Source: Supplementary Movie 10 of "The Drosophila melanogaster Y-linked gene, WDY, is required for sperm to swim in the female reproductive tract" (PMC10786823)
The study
The authors made CRISPR deletion mutants of WDY, a Y-linked gene that earlier RNAi work had tied to male fertility, and examined sperm in the male and female reproductive tracts of Drosophila melanogaster.

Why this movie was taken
It is one of a set filming sperm heads in successive regions of the tract, in control and WDY mutant samples. This one shows WDY mutant sperm in the male ejaculatory duct; a separate movie shows the control. Sperm heads carry Protamine-GFP, shown here in greyscale as bright rods; tails are not labelled. The tract was dissected and mounted in PBS with spacers so the coverslip did not compress it. Single panel, fluorescence, screen-recorded from a microscope preview window and converted to 60 frames per second; many of the 301 frames are repeats. No clock or scale bar is visible in the frames supplied. The paper does not identify the other bright structures in the view. Movement of the tissue as a whole should be told apart from movement of individual heads.

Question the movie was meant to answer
What, if any, movement do WDY mutant sperm heads show within the ejaculatory duct?

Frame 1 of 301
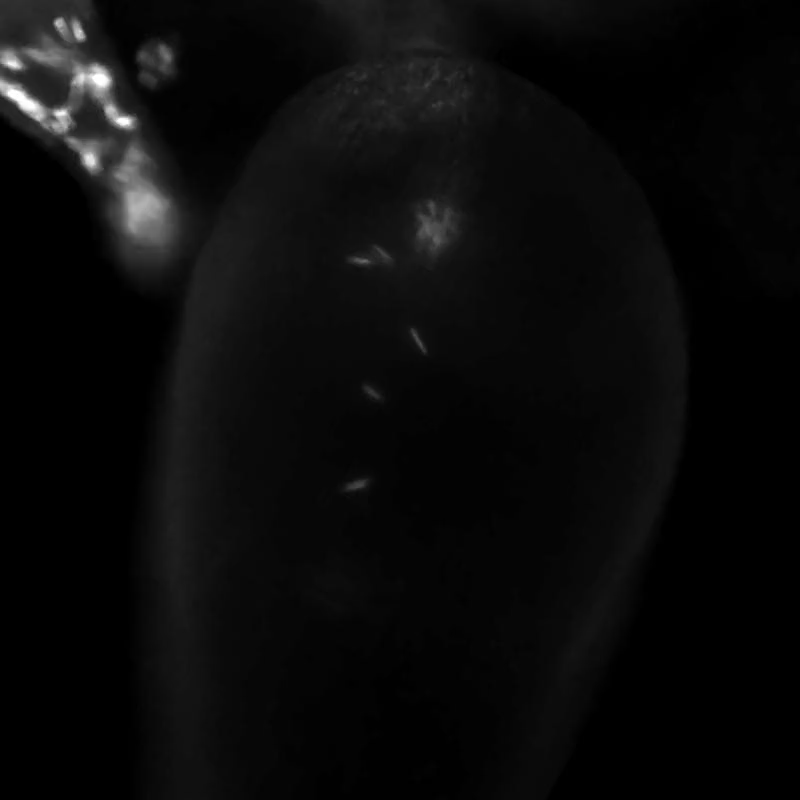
The male's ejaculatory duct is a secretory, muscle-wrapped tube. During mating it receives sperm from the seminal vesicles and seminal fluid from the accessory glands, and passes them toward the ejaculatory bulb and out. In *Drosophila*, each sperm is a nearly 2 mm flagellum with a needle-like head of about 10 µm. Protamine-GFP binds the compacted DNA, so the heads report where these sperm are, while the tails that would drive them stay unseen. WDY encodes a protein with WD40 repeats, probably acting in the flagellum. The experiment asks whether sperm lacking it can still move their heads here, or are only carried by fluid flow and muscle contraction.

The large, faint, round-ended sac is most likely the duct, its dim wall enclosing a broad lumen. Its rounded end joins a narrow neck, with speckled wall around the junction, probably where other parts of the tract connect. About five separate heads lie in a loose file leading away from that end, pointing in different directions, so sperm are sparse in this focal plane and not packed into an aligned bundle. The tuft just inside the necked end could be a clump of heads or something else. The much brighter neighbouring structure is unidentified and should not be read as sperm. A single frame cannot reveal motility; the test is whether heads shift relative to each other and to the wall, rather than with the whole tissue.

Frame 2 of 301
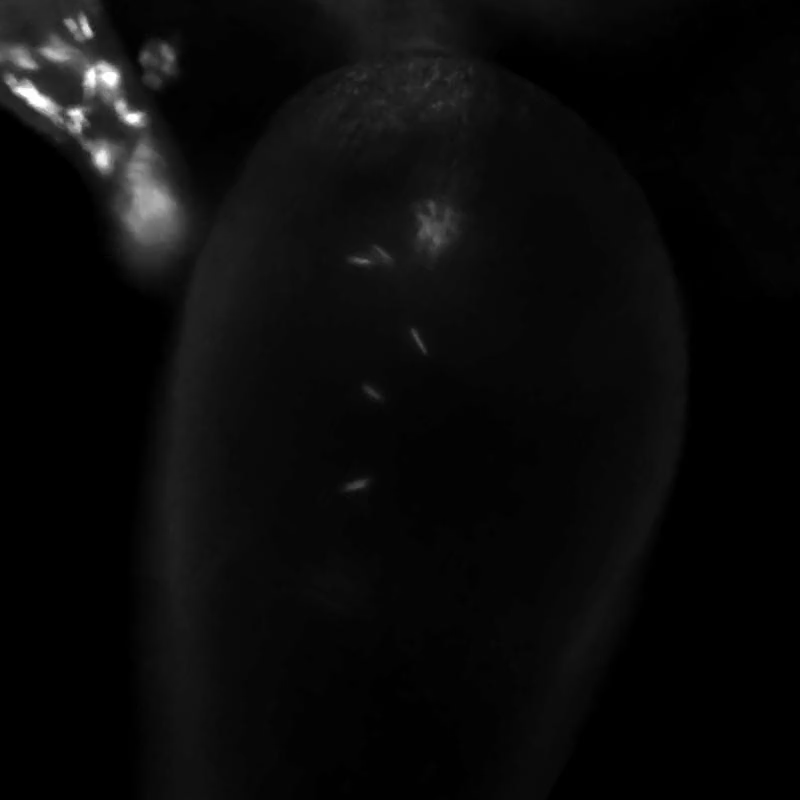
The neighbouring bright organ moves while the sperm in the duct stay still. Its bright pieces shift toward the duct by unequal amounts, and the diffuse mass at its tip changes shape. That uneven deformation suggests a contraction, probably of muscle in its wall, rather than the whole preparation sliding. The small cluster beside it barely shifts. Muscle-wrapped reproductive ducts and gut can both keep contracting after dissection, so movement alone does not identify this organ. A passive pull or a small change in focus could also contribute.

The five heads keep their positions, angles and spacing relative to one another and to the duct wall, and the tuft is unchanged too. Nearby tissue movement therefore neither carries nor stirs the duct contents here. No head movement is detectable in these mutant sperm so far, but the real time between these frames is uncertain and probably short, and the unlabelled tails could still be moving, so this single step cannot establish immotility.

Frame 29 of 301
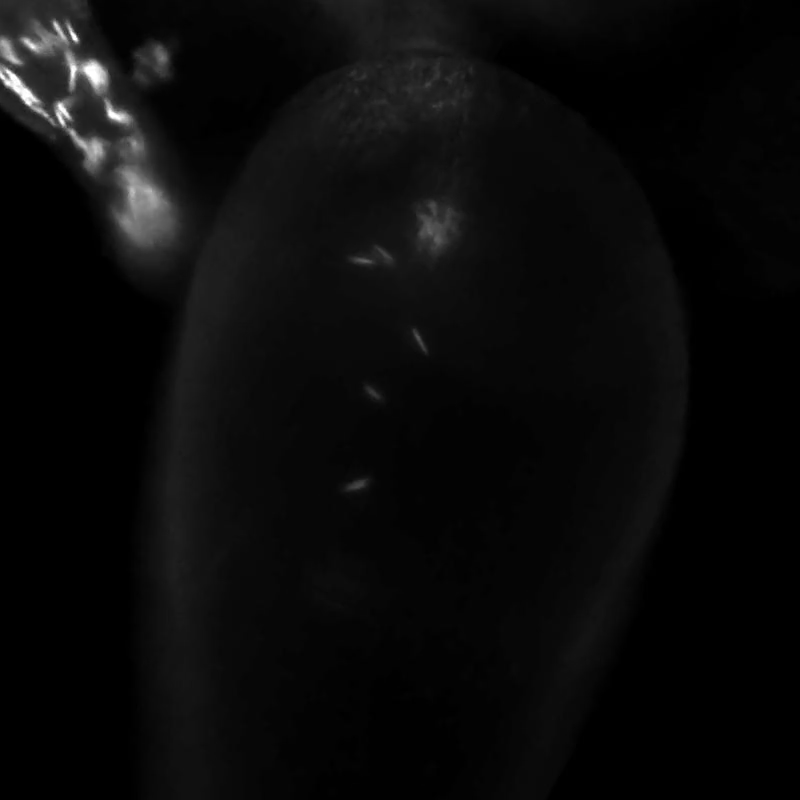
The mutant sperm heads remain still in the duct while the neighbouring organ keeps moving. All five heads, including the close upper pair, hold their angles and spacing relative to each other and to the duct wall, and none rocks, swings or advances. The tuft is equally fixed, so there is no visible flow or squeezing of the duct contents. If playback is near real time, this spans about half a second, long enough that vigorous flagellar beating would probably jostle at least one head. Weak beating or a tethered head could still escape notice.

The neighbouring organ first carries its advance a little farther, then swings back by about two-thirds of a head length, past where it began. Its pieces draw away from the tip as it withdraws, so the lower segment lengthens again. The bright pieces sharpen into thin strands, and the diffuse tip gains texture and separates from the narrow neck. Because the sperm heads stay equally sharp, the organ itself is probably changing depth as well as shape, consistent with muscle contraction or relaxation, although passive settling is possible.

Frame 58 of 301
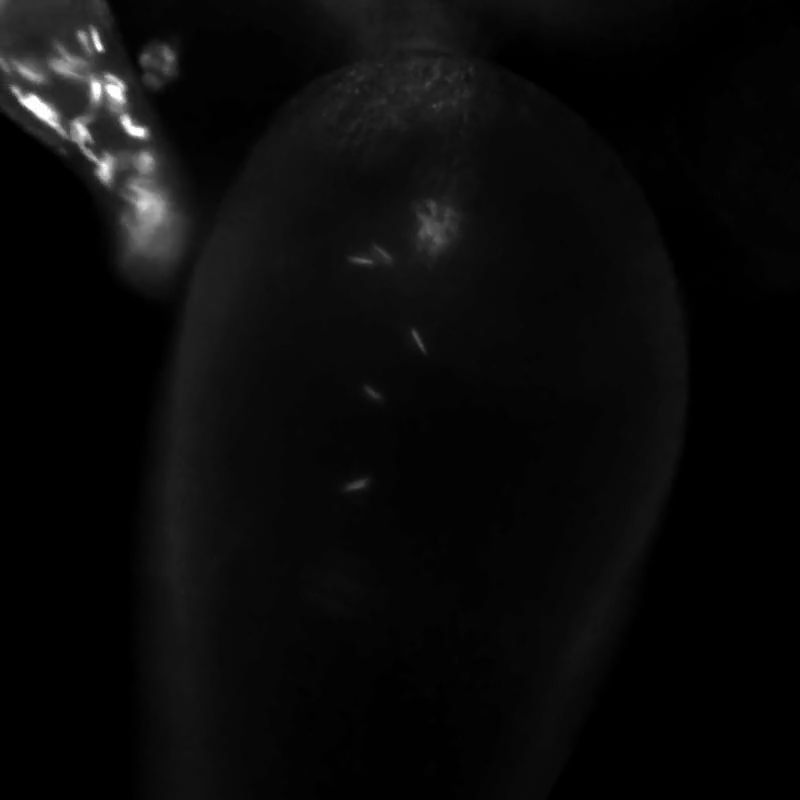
The neighbouring organ makes a second advance toward the duct, while the mutant sperm heads still do not move. It first stretches slightly more as its withdrawal ends, with a curved strand emerging in its diffuse tip. It then turns and gathers speed, its upper bright pieces and neck sliding down and toward the tip, which advances much less. The segment between them shortens by nearly a fifth, and several strands become thicker and blunter. Advance, withdrawal and a renewed advance with shortening fit repeated muscle contraction better than the passive settling I considered before, although two advances do not establish a rhythm. The small cluster beside it shifts too, but less, so it may be attached or lie in fluid the organ displaces.

All five heads keep their angles and spacing, and the tuft and duct wall stay put. Even this tug does not visibly reach the lumen, so the heads are neither carried by it nor seen to move on their own.

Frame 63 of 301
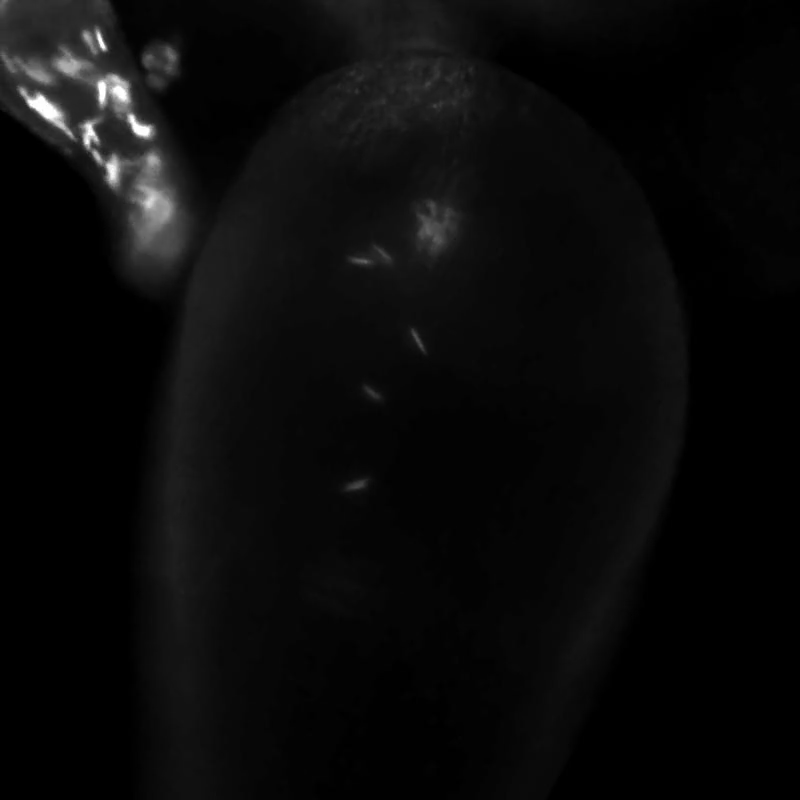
The neighbouring organ continues its advance, with its far end now moving as much as the rest. The neck and diffuse tip swing sideways toward the duct, shifting a little more than the upper bright pieces that led the advance. That sequence could be a contraction spreading along the wall toward the tip, or the tip being pulled along late by muscle that shortened above it. The displacement comes in a single step after near-identical images, which are probably repeats, so it does not show that the organ paused. Its strands sharpen again at once, so their earlier thickening was probably partly defocus or motion blur. The shortening does not depend on that: the neck keeps closing on the tip, and their separation is now about a quarter less than at its greatest. The small cluster again follows slightly.

The WDY mutant heads keep their angles and spacing, and the tuft and duct wall hold still, even with the moving tip close alongside. With so little new time sampled, this adds only modestly to the case against active head movement.

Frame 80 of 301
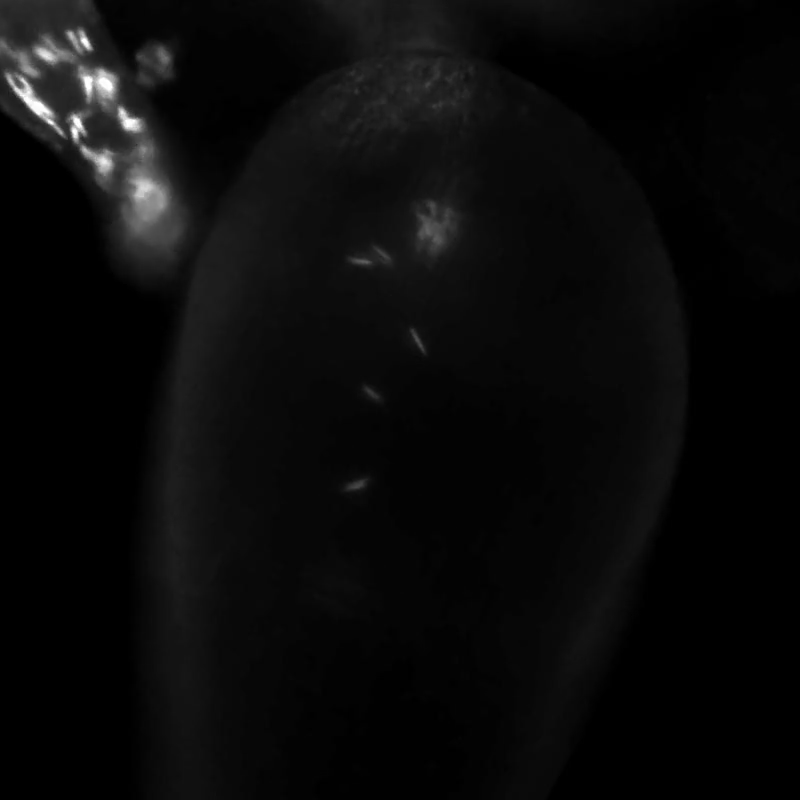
The neighbouring organ now swings back from the duct, beginning a second withdrawal. After an initial hold, its upper pieces retreat about as fast as they advanced, so speed does not tell contraction from relaxation here. Two advances, each followed by a withdrawal, strengthen the case for repeated muscle activity, with this phase probably relaxation and recoil. The upper pieces move farther than the tip, yet the segment between them does not lengthen again, so the organ is partly tilting rather than simply reversing its shortening. One strand opens into a narrow loop while the tip blurs and rounds, which could mean the organ is twisting or changing depth. The small cluster again follows, by less, as expected if it is loosely attached.

The five WDY mutant heads keep their angles and spacing, and the tuft and duct wall stay fixed. The heads have now remained still through both directions of neighbouring movement, so none shows detectable active motion or passive transport, although the unlabelled tails remain untested.

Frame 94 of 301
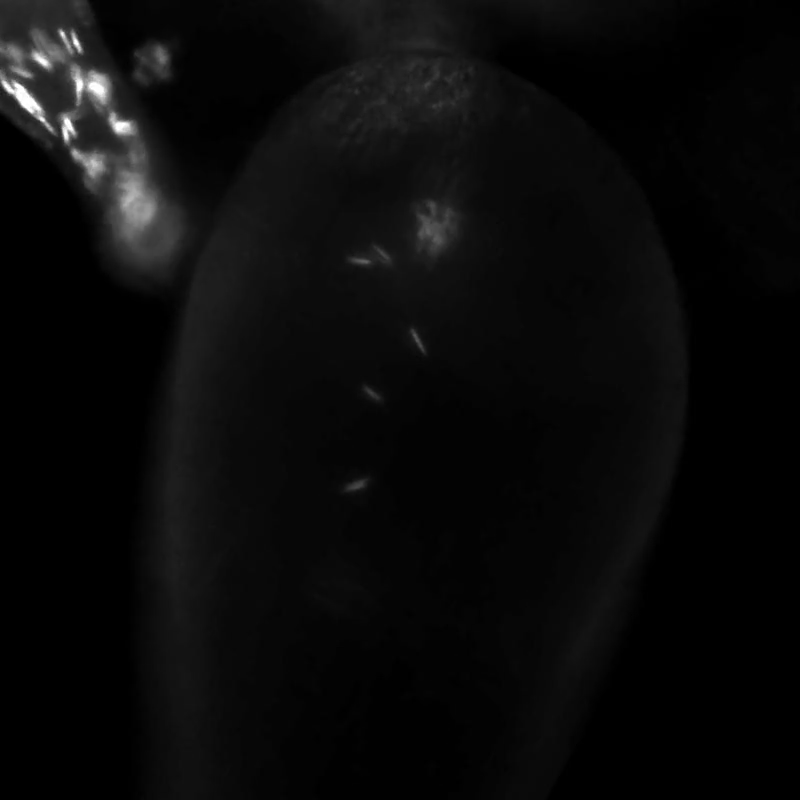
The neighbouring organ continues its second withdrawal and slows toward the end of it, as expected if its muscle is relaxing and the tissue is recoiling. Most bright pieces move back by similar amounts, so this phase is mostly tilting or passive return rather than renewed shortening. The tip does not follow as one body: its bright core shifts away from the duct and resolves into a faint ring, while its outer edge beside the duct hardly moves. The core may be rolling within the wall, or the organ may be turning so that a folded or hollow part comes into focus. The narrow loop higher up closes to a strand, which also fits twisting or a depth change. The small cluster again follows slightly.

The five WDY mutant heads keep their angles and spacing, and the tuft and duct wall stay put. This extends the observation of stillness without revealing whether the tails beat.

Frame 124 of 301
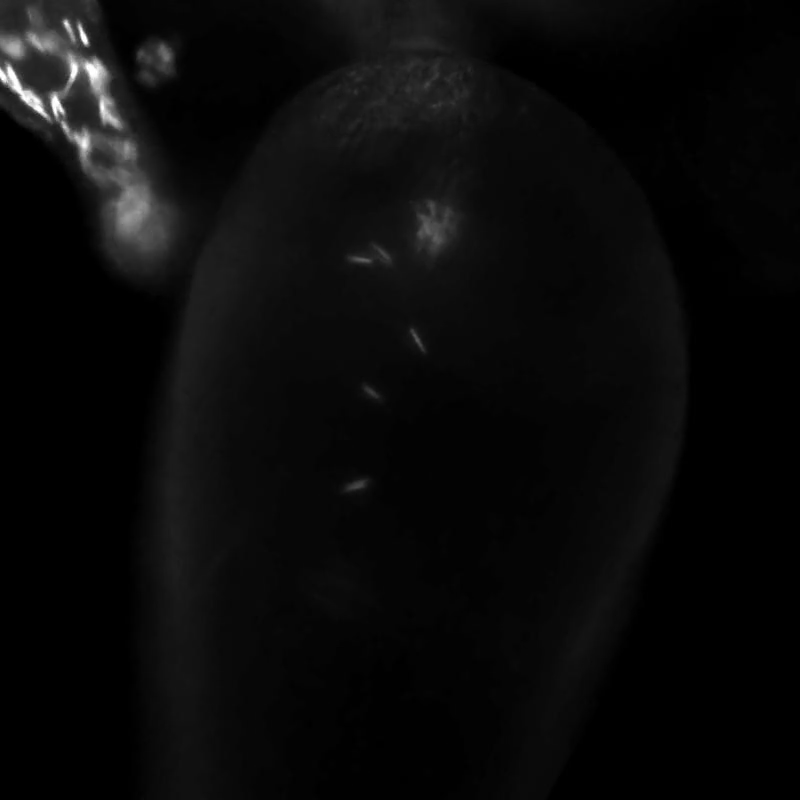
The neighbouring organ now lengthens again between its upper bright pieces and its tip, the extension that was missing earlier in this withdrawal. It barely moves at first, then its neck opens into a chain of loops, and late in the interval the middle pieces pull up and away while the bright core of the tip stays nearly level. That fits relaxing muscle letting the shortened segment stretch, although a contraction farther up, out of view, could also be pulling on it. The upper end shifts slightly toward the duct as the middle moves away, so the organ is also bending or turning. Strands bordering dark gaps could be folds of its wall or contents around a lumen. The small cluster moves slightly with the upper end.

The five WDY mutant heads again keep their angles and spacing, and the tuft and duct wall do not move. Neither active head movement nor transport is detectable over this longer stretch.

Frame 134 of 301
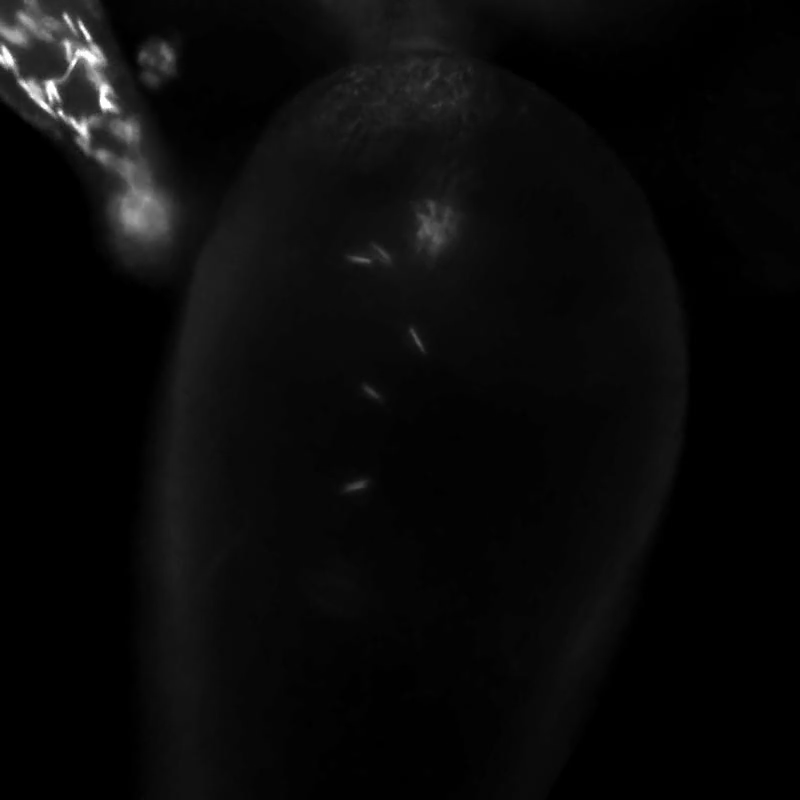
The neighbouring organ keeps lengthening, and its neck now thins as it stretches. The middle pieces draw farther up and away from the tip in small steps, while the bright core of the tip edges slightly toward the duct, so the neck is being drawn out from both ends. The elongated core becomes rounder and more compact, joined to the rest by a narrow strand. Relaxing lengthwise muscle could allow this, but a tube also narrows and lengthens when circular muscle squeezes it, so the extension need not be passive as I favoured earlier. Turning in depth could account for part of the core's rounding. Near the upper end, the curved strand straightens into a peak, showing that the wall or contents still deform unevenly, and the small cluster again follows slightly.

The five WDY mutant heads keep their angles and spacing, and the tuft and duct wall hold still, adding a little more time without detectable head movement.

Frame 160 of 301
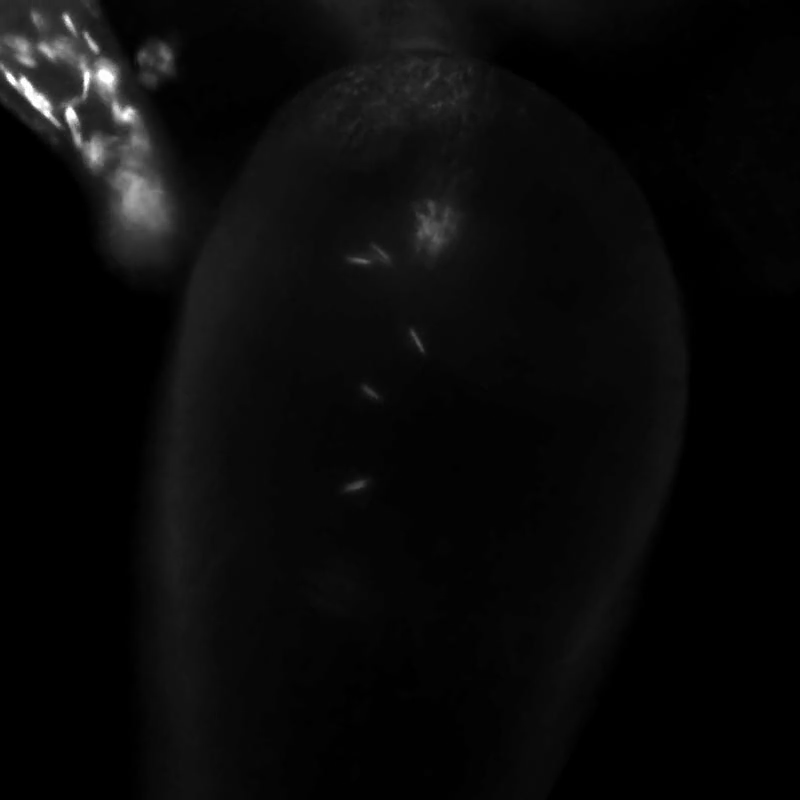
The neighbouring organ shortens again, reversing the stretch of its neck, and swings toward the duct as it does so. Its upper and middle pieces travel sideways toward the duct by about half a head length and then begin to ease back, the third such swing. They also move down toward the tip while the bright core of the tip draws back toward them, so the neck is compressed from both ends and loses about a third of its stretched length. It first folds into a short crossways band, then thickens and merges with the core, which loses its compact, round outline. Lengthwise muscle pulling the ends together could do this, as could elastic recoil after circular muscle relaxes. The shortening is about as fast as in the second advance, though here it starts from a more stretched neck. Higher up, the peaked strand breaks into separate blunt pieces, consistent with folding or turning in depth. The small cluster moves out and back by far less, suggesting its link to the organ is loose at most.

The five WDY mutant heads keep their angles and spacing, and the tuft and duct wall stay put. This further stretching and shortening cycle next door neither carries them nor coincides with detectable head movement.

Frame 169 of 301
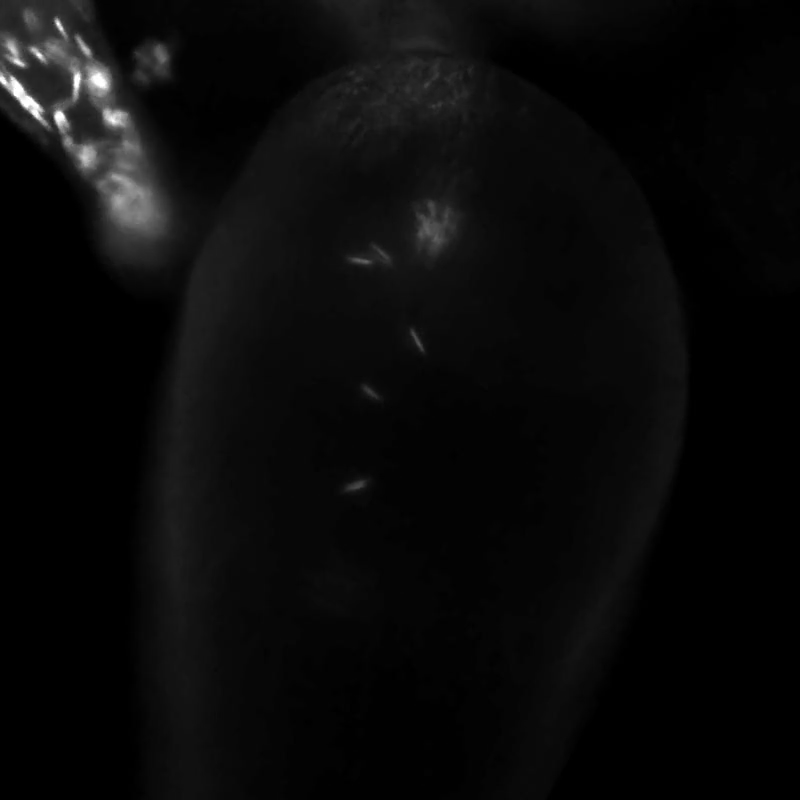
The neighbouring organ stops shortening and swings away from the duct, nearly as one piece. After an initial hold, probably repeated images, it retreats in two small steps. Its upper pieces, neck and tip all move in the same direction, the middle slightly farther than the upper end, while the distance from neck to tip hardly changes. The organ therefore tilts or is pulled as a unit, probably by muscle or recoil farther up and out of view, rather than by further shortening of its own wall. A faint ring reappears in the core of the tip, as it did during the second withdrawal. Its return with the same direction of movement favours a folded or hollow part turning into focus over a new change inside the tip. The small cluster follows by less and changes outline, so it probably turns as it is drawn along.

The five WDY mutant heads keep their angles and spacing, and the tuft and duct wall stay fixed, so there is still no detectable head movement, active or passive.

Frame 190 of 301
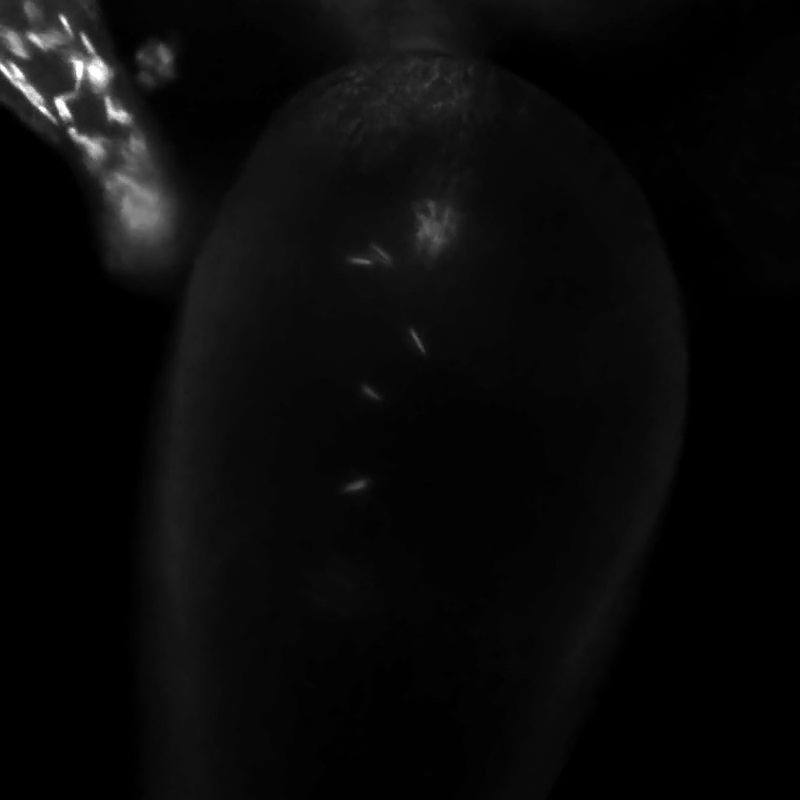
The neighbouring organ begins to lengthen its lower part again, undoing the shortening that preceded its last withdrawal. In small steps, the middle pieces draw up and away from the tip while the bright core of the tip moves down and toward the duct. The organ has now stretched and shortened repeatedly, as expected of a tube whose muscle alternates between contraction and relaxation, though I cannot tell lengthwise muscle relaxing from circular muscle squeezing. The strands around its dark gap sharpen into an angular frame as they stretch apart, probably folds pulled taut or turned into focus. The ring in the core fades as the tip swings back toward the duct, which again favours turning in depth over a new internal change. The small cluster follows slightly toward the duct.

The five WDY mutant heads keep their angles and spacing, and the tuft and duct wall hold still, so this renewed extension brings neither active head movement nor transport.

